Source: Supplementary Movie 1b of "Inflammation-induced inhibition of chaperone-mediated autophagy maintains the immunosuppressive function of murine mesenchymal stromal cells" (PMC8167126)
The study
The authors ask whether chaperone-mediated autophagy (CMA), a selective route for delivering proteins to lysosomes, affects how mouse bone marrow mesenchymal stromal cells (MSCs) act on T cells. They change the level of LAMP-2A, the lysosomal receptor that CMA needs, and culture the MSCs with immune cells.

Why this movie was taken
It is the knockdown half of a pair; Movie 1a shows MSCs with a scrambled control shRNA. Here MSCs carrying shRNA against LAMP-2A were pretreated with mitomycin C, which stops them dividing, and cocultured with mouse splenocytes in the presence of anti-CD3/CD28 antibodies, which activate T cells. Single greyscale panel with no fluorescent marker described and no labels, clock or scale bar. Images were taken every 30 min within 12 h of starting the coculture, on an Operetta High-Content Imaging System. The file repeats frames (83, about 31 distinct), so the exact time of each frame is uncertain.

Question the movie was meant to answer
How do splenocytes move and position themselves relative to LAMP-2A-knockdown MSCs during the first hours of coculture?

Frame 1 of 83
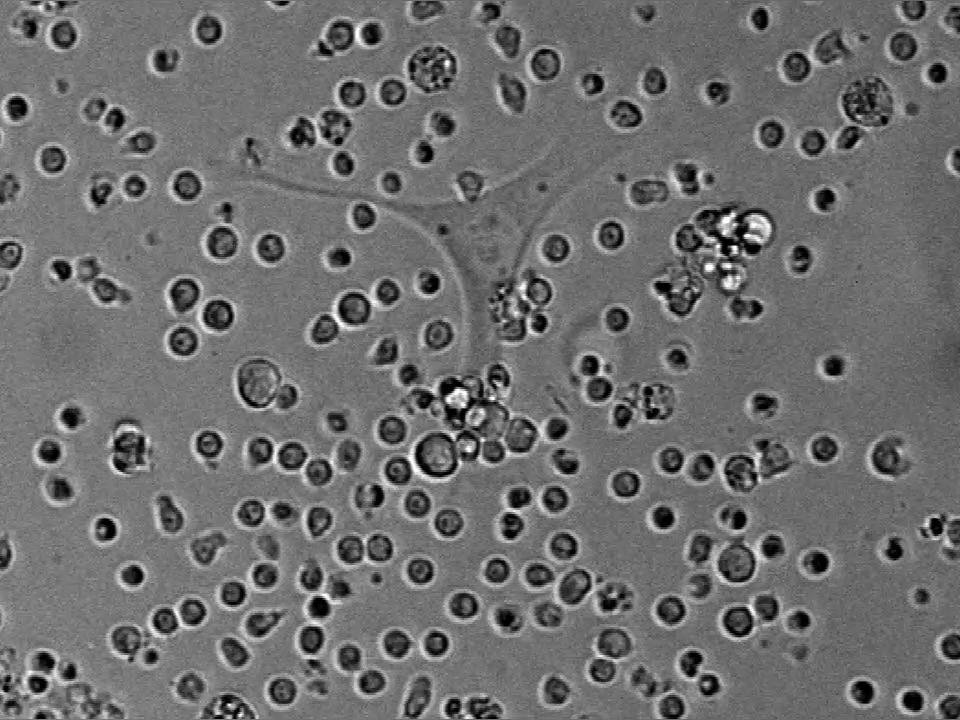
A bone marrow stromal cell lies flat among splenocytes, a mixed spleen population of T cells, B cells and myeloid cells that cannot be told apart here without markers. The stromal cell stretches thin arms from a broad body with a faint nucleus. Mitomycin C has blocked its division, but it can still secrete and adhere. Its LAMP-2A has been knocked down, so it should import fewer CMA substrates, normally delivered by HSC70, into lysosomes for degradation. Anti-CD3/CD28 triggers the T-cell receptor and costimulation. From other work, the IFN-γ and TNF that activated T cells release induce mouse MSCs to make chemokines, which draw T cells in, and iNOS, whose short-lived nitric oxide suppresses T cells nearby. In one study, cytokine-treated MSCs made no detectable nitric oxide before 12 h (PMC7249370), so these first hours probably show positioning ahead of that suppression. The experiment asks whether reduced CMA changes it.

At this point most splenocytes are small, round, separate and spread across the dish, with much of the stromal cell's surface bare. A few are elongated or tailed, suggesting polarised, crawling cells; larger smooth ones may be blasts or myeloid cells, and coarsely granular ones may be macrophages or dying cells. One clump sits at the end of the lower arm and a smaller group beside the body, but another lies away from any visible stromal cell. Clumping alone therefore does not show attraction, which needs movement over time and the control movie.

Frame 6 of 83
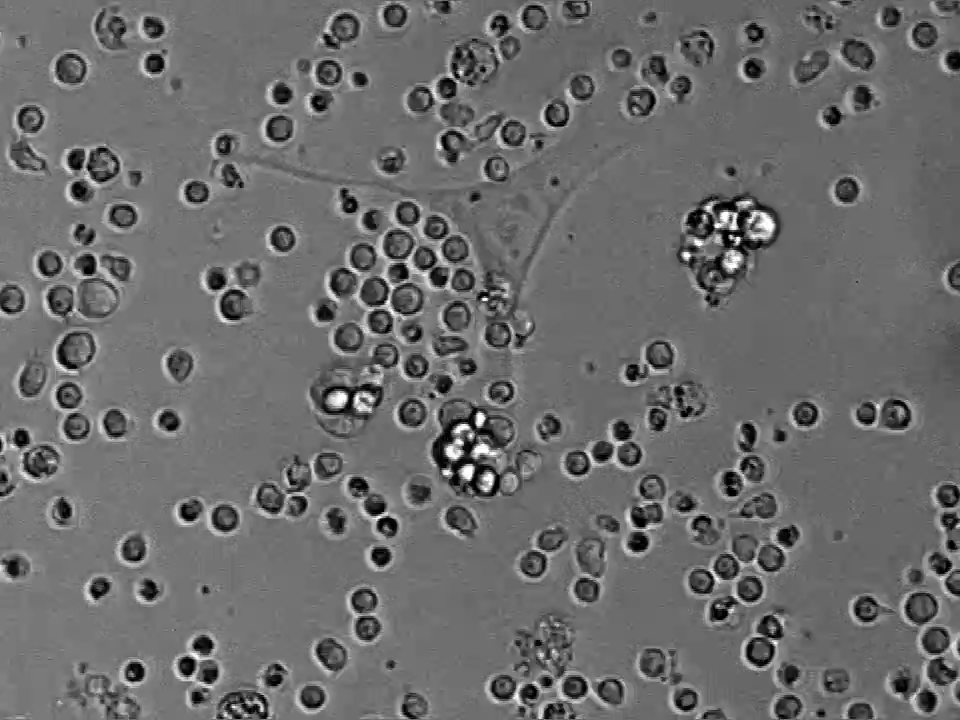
Splenocytes have redistributed within what is probably one imaging interval, gathering beside the stromal cell while its own shape barely changes. About two dozen now form a loose raft in the hollow between its left and lower arms, where only scattered cells lay before. Crawling T cells could cover this distance in 30 min, so chemokine attraction or retention by adhesion is plausible. Yet the raft lies mostly alongside the stromal cell rather than on it, its nuclear region stays bare, and the opposite flank has emptied. That one-sidedness fits a local cue, but also passive drift of loosely attached cells, and individual tracks cannot be followed across this gap.

The clump at the lower arm has become compact and refractile, as cells pile up, but so has the distant one. Compaction therefore needs no visible stromal contact; it probably reflects splenocyte–splenocyte adhesion, which in activated T cells often involves LFA-1 binding ICAM-1.

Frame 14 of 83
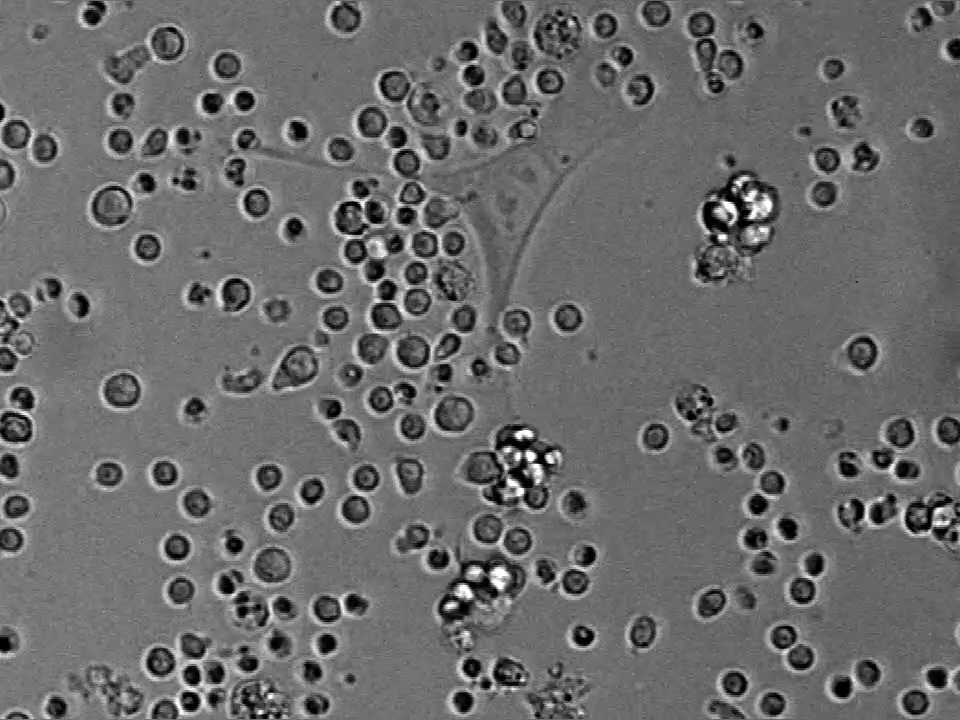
The splenocyte gathering beside the stromal cell persists but is now looser. Its cells have changed neighbours and spread across the base of the left arm to join others along the upper edge of the body. This looks like loose, exchangeable retention, perhaps by weak integrin adhesion or local chemokine, rather than stable binding, though individual cells cannot be traced across the gap. Persistence argues somewhat against simple drift. Yet the opposite flank stays almost bare, where a chemokine diffusing evenly from the stromal cell should also attract cells, so uneven cell supply or drift still matters.

Most of the stromal body remains uncovered, and its spread shape suggests that it is still adherent. The large tailed cell at the raft's outer side is probably polarised and crawling.

Refractile clumps persist at the lower arm and at the distant site. The one at the lower arm now lies farther from the stromal nucleus, by one to two lymphocyte diameters, as if carried outward along the arm or only loosely held by it. Another clump has appeared below the arm while the small one by the raft has gone. That clump may have moved or been rebuilt, so aggregates appear dynamic too.

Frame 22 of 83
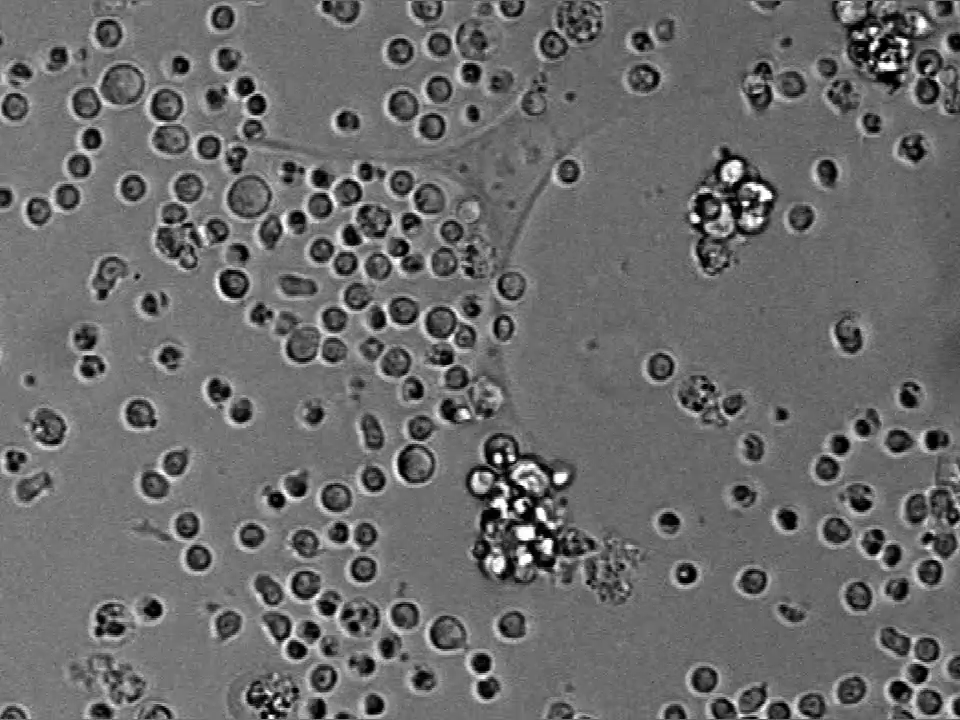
Splenocyte aggregates appear to be coalescing. The clump at the end of the stromal cell's lower arm and the one just below it have been replaced by a single larger, elongated pile, with no clump left at the lower site. Fusion is the likeliest reading, since crawling cells could close a gap of a few cell diameters in one 30-min interval, although cells could also have left one clump and joined the other. LFA-1–ICAM-1 adhesion between activated T cells would hold such a pile together. The distant clump stays similar in size, and another large one now lies farther away, so clumping still does not depend on visible stromal contact.

The raft remains between the left and lower arms and has spread outward beneath the left arm, while cells along the upper edge of the body have thinned out. Its cells stay mostly separate and unpiled, so it probably reflects weak retention rather than the tight adhesion in clumps. The opposite flank and nuclear region remain largely bare, again arguing against evenly spread attraction.

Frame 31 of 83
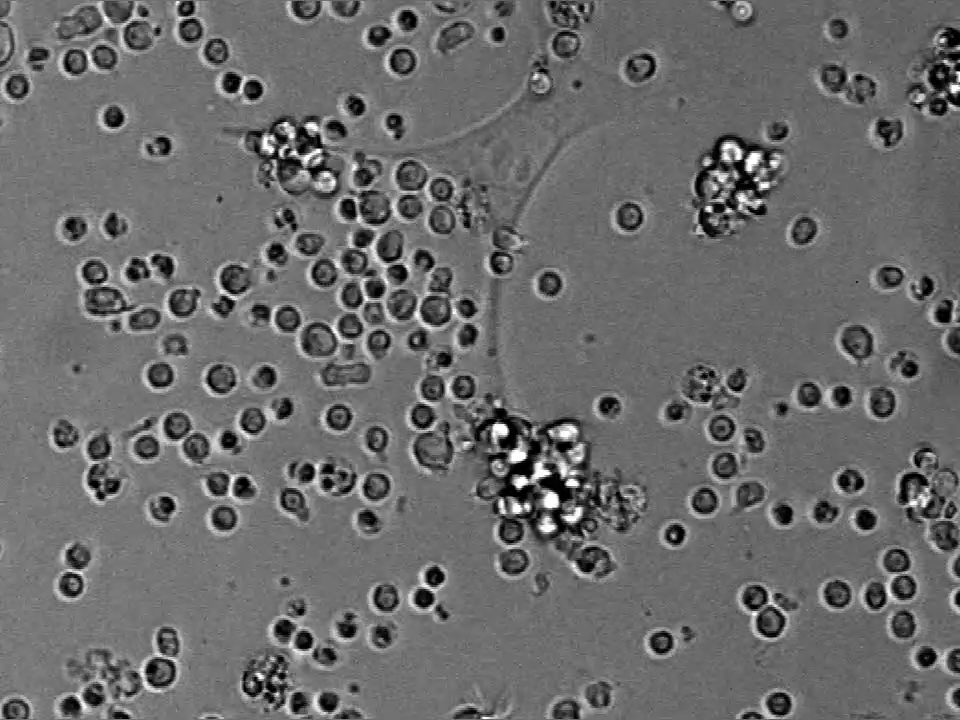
Splenocytes are now converting from loose retention to tight clustering at the stromal cell itself. A compact, refractile clump of about ten cells has formed over its left arm, where separate cells lay before, and the outer upper part of the raft beneath that arm has thinned. Raft cells probably crawled together and locked on, as expected if T-cell receptor signalling has raised LFA-1 affinity for ICAM-1, though a clump could also have moved in whole. The raft may therefore be a recruiting ground for clumps, more than the purely weak retention I suggested.

The large pile at the lower arm has broadened and shifted closer to the arm, and its granular neighbour has moved with it, so they are probably stuck together. Two clumps now sit on or beside stromal arms, which suggests the arms act as anchors, perhaps through stromal ICAM-1 or VCAM-1. Yet the distant free clump persists, and the stromal nucleus and opposite flank remain almost bare.

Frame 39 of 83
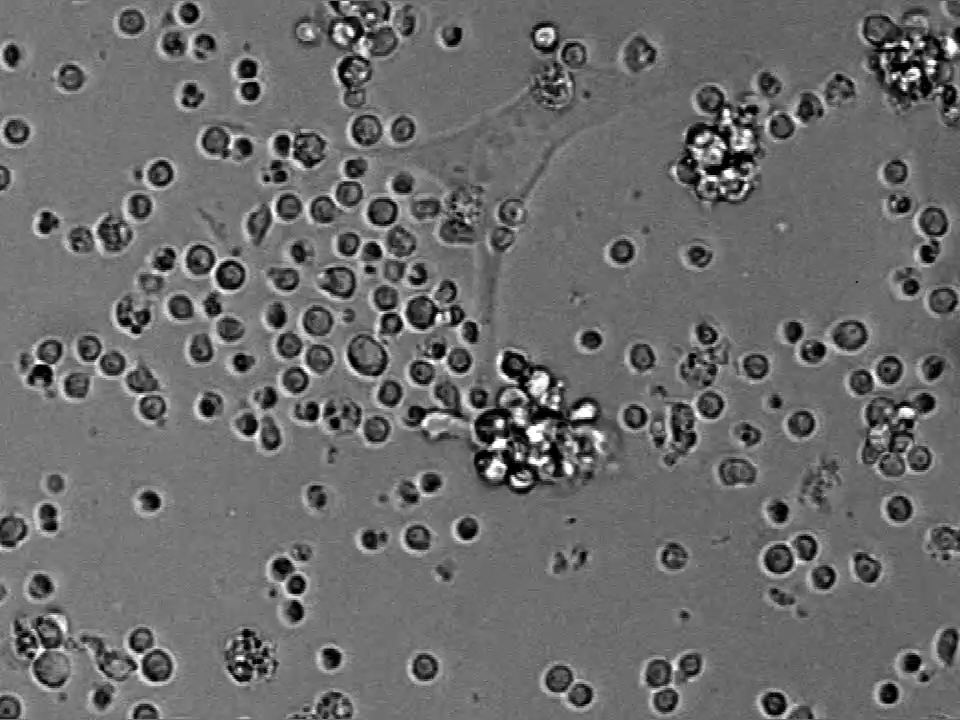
Splenocyte clumping at the stromal cell turns out to be reversible. The compact clump on the left arm has gone, leaving a few separate cells, and a refractile cluster now lies above that arm. The clump either came loose and moved as a unit or dispersed while another arrived. My reading of stable locking-on was therefore too strong, and the arms look like weak anchors at best.

Splenocytes elsewhere have rearranged without any displacement common to the field, as expected if cells mostly crawl independently rather than ride a bulk current. Local flow could still carry some, since the distant clump and the large pile have each moved a cell diameter or two the same way. The raft still lies between the left and lower arms, but its far side has cleared. The large pile has moved up along the lower arm and stayed cohesive, so splenocyte–splenocyte adhesion seems stronger than splenocyte–stromal adhesion.

A granular cell now sits on the stromal cell's upper arm and another on the left margin of the body. The first may have crawled there, since a similar cell lay just beyond that arm and the clumps moved the opposite way. Either could be a macrophage, but identity is uncertain.

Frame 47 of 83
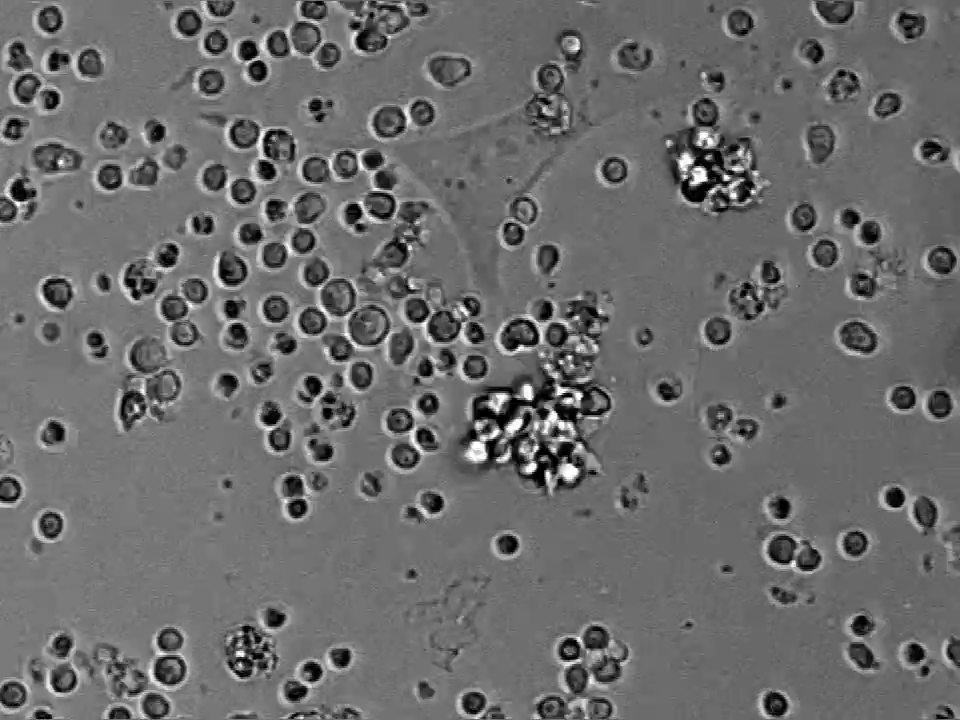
The splenocyte raft beside the stromal cell is holding while the base of that cell's lower arm broadens. A row of cells now covers the arm's farther part, so retraction cannot be told from spreading, nor loss of contact with the large pile from concealment. The pile stays about 11 lymphocyte diameters from the stromal nucleus, as before, which gives no sign that arm and pile have pulled apart. The granular cell that lay on the stromal body has left too, or broken up, with granular cells or fragments now just outside the stromal edge, so that contact was not lasting.

Several recognisable raft cells, including the large smooth one and its neighbour with a bright fragment, have moved only about one cell diameter. A pair on the opposite edge and the granular cell on the upper arm also stay. Crawling T cells could have gone much farther, so some local retention is supported, by the stromal cell, by their neighbours or simply because these cells are not motile.

The pile remains cohesive although its stromal contact cannot be seen, again favouring splenocyte–splenocyte adhesion. The clump beyond the upper arm persists, but the farthest one has gone from view. The stromal nucleus remains bare.

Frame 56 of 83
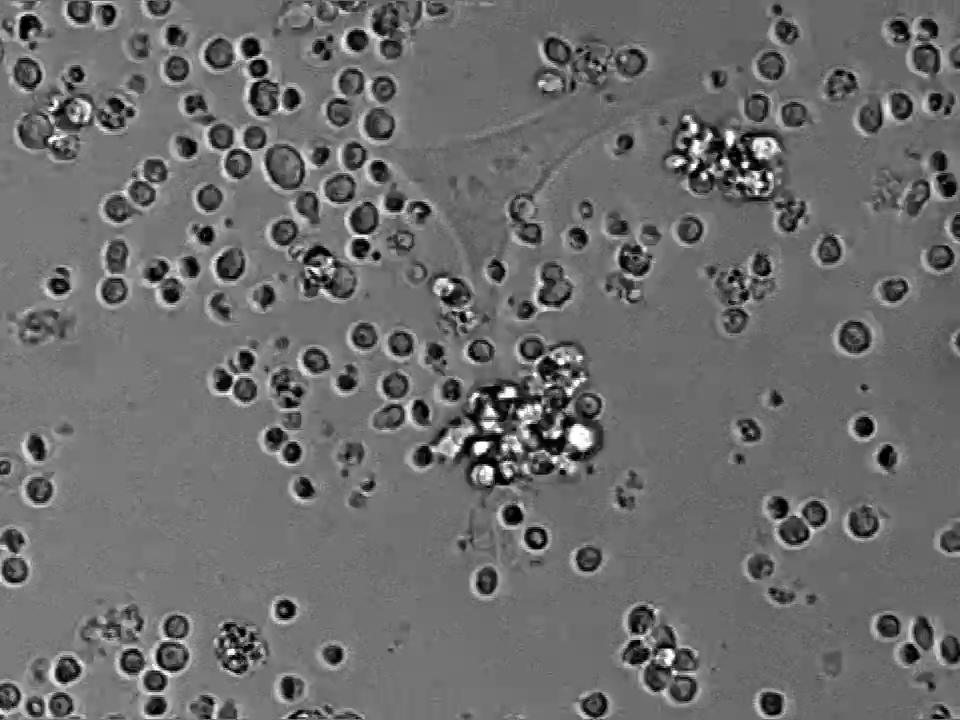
The splenocyte raft is now breaking up rather than condensing. A gap has opened through its middle, separating cells near the stromal left arm and body from others beside the large pile. A small refractile knot remains in the raft, so some cells have probably clustered while others dispersed. Several cells now lie on the opposite flank, so its earlier bareness probably reflected uneven cell supply or drift as much as any one-sided stromal cue. The pair on that edge persists, but the granular cell on the upper arm has apparently moved off it, so stromal contacts vary in duration.

The large pile holds its place and has closed around its granular neighbour, again favouring strong splenocyte–splenocyte adhesion. Faint thin strands now emerge on its far side, in line with the stromal lower arm. They could be the arm's tip or retraction fibres, but a similar faint outline lay farther out, well clear of the pile, in the previous image, so a thin cell or membrane remnant that moved in is as likely.

The edge of the stromal upper arm can now be followed to the clump I had treated as free, which therefore may have stromal contact after all. The stromal nuclear region stays bare.

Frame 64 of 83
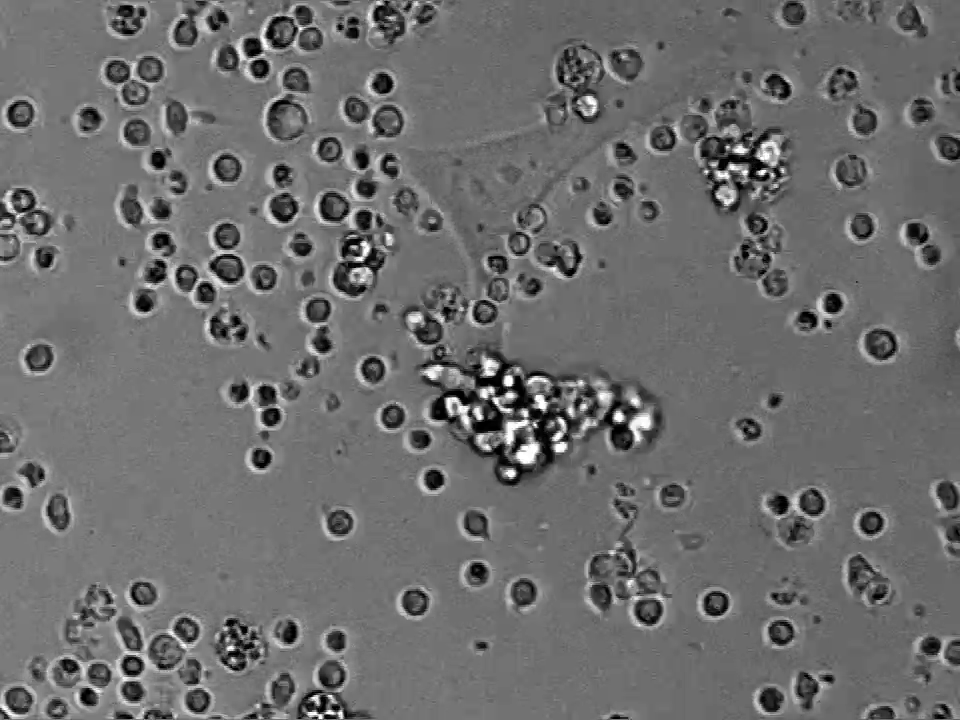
The largest splenocyte aggregate has stretched. It has lengthened sideways away from the stromal lower arm, covering nearly half as much area again, while several separate cells that lay between it and the raft are gone from there. Those cells may have been recruited, but the same pile could also have spread or an outside group joined it, and its blurred far end is probably stacked out of focus, so true growth is uncertain. The clump beside the upper arm has instead lost about a third of its area, with loose cells now around it; either it has compacted or adhesion there is being lost.

Splenocytes now line the once-bare flank, forming a short row along the lower arm's edge and another between the upper arm and its clump. This weakens the one-sided cue further and fits brief retention at stromal margins. The raft knot persists slightly nearer the stromal cell, as does the granular cell by the lower arm.

The faint strands beyond the pile have disappeared, as expected of a loose remnant, though a retracted or hidden arm tip is not excluded. The arm still enters the pile. The nuclear region remains bare.

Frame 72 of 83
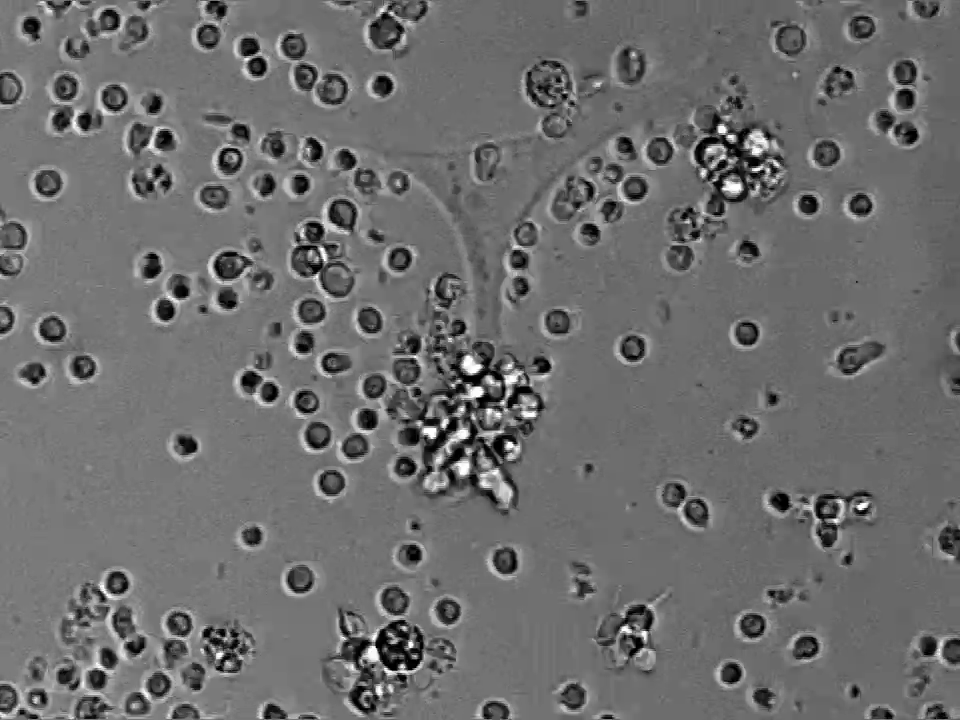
The largest splenocyte aggregate is reorganising. Its long, blurred side extension has gone, and it is now a compact mass around the end of the stromal cell's lower arm, only slightly larger than before it stretched. Its cells may have folded back by pulling on one another, or the overhanging end may have detached, so the stretch brought little lasting growth. Remaining on the arm through this change supports a real anchor there, perhaps ICAM-1 or VCAM-1. The upper-arm clump has not shrunk further and has regained some area, so adhesion there is not steadily failing.

Splenocytes still line the stromal margins, now along the left arm too, while the raft's refractile knot has loosened. One oval cell now lies on the stromal body near the nucleus, so that region is no longer bare, though this single contact could be passing. The stromal cell looks slightly narrower, with a clearer lower arm, which could reflect mild contraction or focus.

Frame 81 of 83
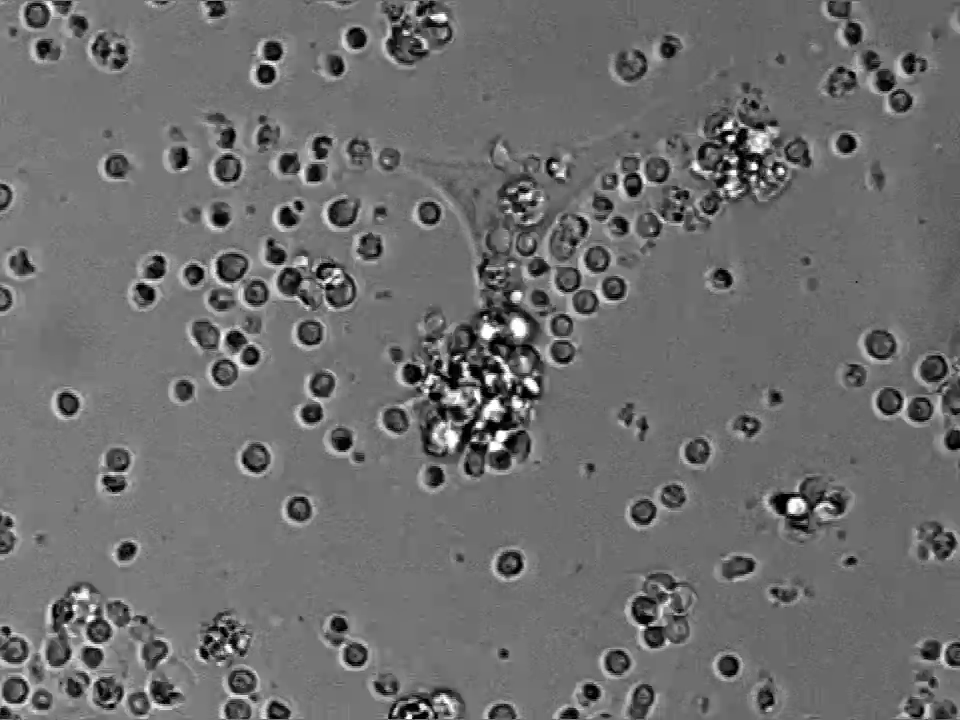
Splenocytes have shifted onto the stromal cell itself. Several now lie along its lower arm and lower body, which were mostly clear, and a granular cell sits on the body. It is probably the one that was just beyond the upper edge, perhaps a macrophage that crawled there, though its path is not visible. The oval cell near the nucleus is no longer recognisable, so that contact was probably brief.

The large pile has moved closer to the stromal body, by about two lymphocyte diameters, staying compact around the lower arm. Its cells may be crawling along the arm, or the arm may be shortening beneath them; either way, anchorage looks mobile rather than fixed.

The once-bare flank now holds a crowd several cells deep, while the raft has thinned beside the pile and withdrawn from the lower arm's edge. The early one-sidedness was therefore not a lasting stromal property. Retention near this LAMP-2A-knockdown cell has become more obvious, but clumps elsewhere also persist. In the scrambled-control movie splenocytes gather on a stromal body too, so retention at a stromal cell does not by itself point to reduced CMA.

